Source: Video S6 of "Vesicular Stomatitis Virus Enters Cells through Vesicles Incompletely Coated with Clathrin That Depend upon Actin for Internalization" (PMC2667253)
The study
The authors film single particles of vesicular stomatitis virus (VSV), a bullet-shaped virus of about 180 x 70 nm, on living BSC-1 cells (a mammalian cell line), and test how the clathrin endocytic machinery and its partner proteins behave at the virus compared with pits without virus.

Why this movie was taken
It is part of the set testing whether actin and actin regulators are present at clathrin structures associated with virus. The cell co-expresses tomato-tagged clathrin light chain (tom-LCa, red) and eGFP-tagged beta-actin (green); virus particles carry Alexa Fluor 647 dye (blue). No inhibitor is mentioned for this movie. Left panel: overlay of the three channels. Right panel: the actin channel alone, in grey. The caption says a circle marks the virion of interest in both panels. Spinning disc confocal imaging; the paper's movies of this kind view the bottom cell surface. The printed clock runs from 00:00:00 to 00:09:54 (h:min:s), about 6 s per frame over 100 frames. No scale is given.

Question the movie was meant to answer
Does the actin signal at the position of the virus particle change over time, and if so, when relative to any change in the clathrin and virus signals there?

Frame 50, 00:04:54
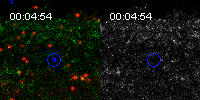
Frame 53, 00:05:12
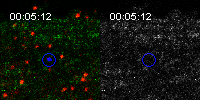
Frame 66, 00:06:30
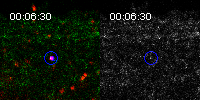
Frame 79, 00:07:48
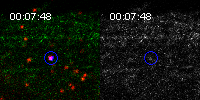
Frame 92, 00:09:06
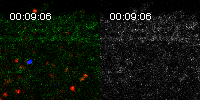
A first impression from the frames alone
Beta-actin gathers at the virus only after its clathrin coat is full, and disappears as the coat is lost. Seen in the frames: beta-actin in the circle stays like the surrounding cortex while most of the clathrin accumulates (318-366 s). It rises from about 372 s and is clearest at 408-480 s, while clathrin is almost level. It falls at 486-492 s with the coat and is at background by 498 s, when the virus jumps away. One bright actin pixel remains inside the circle at 492 s, when clathrin is nearly gone, so some actin may outlast the coat by a frame. Inference: filaments assemble beside a stalled, full coat and help close or release it. This one particle shows order in time, not a requirement for actin. The actin signal flickers strongly from frame to frame.

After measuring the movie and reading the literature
Actin joins one virus pit after most clathrin
At the single virus particle filmed entering a cell with labelled actin, the actin rose above background only after most of the clathrin coat had built up, roughly half a minute to a minute behind it, and was gone when the coat was lost and the virus moved away, an order the source paper already describes and draws.

Limits first. Only one virus particle in this paper's films carries tagged actin with it (1 of 1), so the result cannot be repeated here. No cell with red clathrin alone is available to measure light leak. A late actin step is not special to the virus: 5 of 29 complete virus-free pit tracks show one at p<0.05, and one rises more (31 against 25).

What is seen: the virus drifts on the surface without clathrin until about frame 53, gains a coat, sits nearly still, then loses the coat and jumps at frame 84. Actin is at background before the coat (-0.1), barely above it while clathrin nears its plateau (6.1, frames 58-62), and clear from frame 63 (27.9, frames 63-82). It is at background again at frame 84. In those frames 0 of 445 other positions match it; over any 20-frame window 2 of 239 do, both at very bright early clathrin. Half-rise of actin trails clathrin by 39 s (27-64 s), or 45-74 s with other apertures. The sign is stable, the size is not.

Light leak feeds some signal, since virus-free pits look green in proportion to their clathrin. Yet the virus pit lies below that line early and above it late, so leak alone is unlikely to set the timing. Saturated red pixels and flickering actin weaken the measurement. Actin outlasting the coat rests on one frame and is not supported.

Other movies, one particle each: Arp3, cortactin and dynamin all rise late on the clathrin plateau (3 of 3). Auxilin peaks as the coat starts to fall. These agree with the order but are not actin.

The paper already holds the result. Fig 5A plots this event and Fig 5B averages nine. Fig 6 shows that actin drugs cut completion, not capture. The discussion and Fig 8 place actin after coat growth stops. The reader's order and 'stalled coat' agree with that; 'full coat' does not, since the authors argue for a partial coat. Stalling, force and requirement are inferred, not shown by this film. The same group's follow-up and virus-free work give the same logic.

One mismatch remains. The authors' three-point weighting applied to this film gives about 4-8% actin at 36-54 s where they plot 13-15%. Mask, raw data or display clipping could explain it. The timing in this film is confirmed for one event; the finding is in the source paper.

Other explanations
Spill-over as sole cause, 5%: virus-free green scales with red, and may supply up to about half of the late raw signal; but green is low at f58-62 with clathrin high, and later exceeds the line. No single-label control exists.
Chance fluctuation of actin at a bright pit, not tied to the virus, 10%: for, 5 of 29 virus-free tracks step at p<0.05, one rises more than the virus, and 2 of 239 sites reach its 20-frame level; against, 0 of 445 sites in the same frames and timing bounded by the coat.
Actin rises in step with clathrin and the lag is detection noise or red saturation, 10%: for, Fig 5A and 5B and the word 'steadily'; against, bootstrap and the aperture series. The wider, mostly unclipped aperture also levels near f60, with a later creep of about 15-20%, so saturation is only partly excluded.

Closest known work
Nearest: PMC2667253 (source; opened): same event, same order; it gives no lag in seconds in the passages read and plots an earlier onset. What is left as new: at most the size of the lag at one particle.
PMC2947997 (opened): coat stalls on the long VSV axis, then actin machinery is recruited; short DI-T particles lack the cortactin burst and actin need. Uses cortactin and latrunculin B rather than tagged actin.
PMC9217951 (opened): without virus, branched actin assembles at sites stalled between coat expansion and scission, plateau about 10 s.
PMC3323523 (search result only, not opened): dynamin-actin feedback.

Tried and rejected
Spill-over as full explanation. Random cortical fluctuation: rejected for the same frames (0 of 445), weaker over any window (2 of 239). The late step as a virus-specific mark: not supported (5 of 29 virus-free tracks). Saturation hiding in-step growth: only partly excluded. Actin outlasting the coat: one frame, not supported. Actin at the virus after release (f84-100 mean 9.5): within 1.8 SD of the spatial null, dropped. Reproducing Fig 5A: clathrin and the broad late actin level match, but early actin does not in 8 aperture settings (4-6.5% and 4.5-8.3% against 15 and 13%). First ring detector failed, replaced. Loss-aligned virus-free pits: green rises only from about 9 to 13.

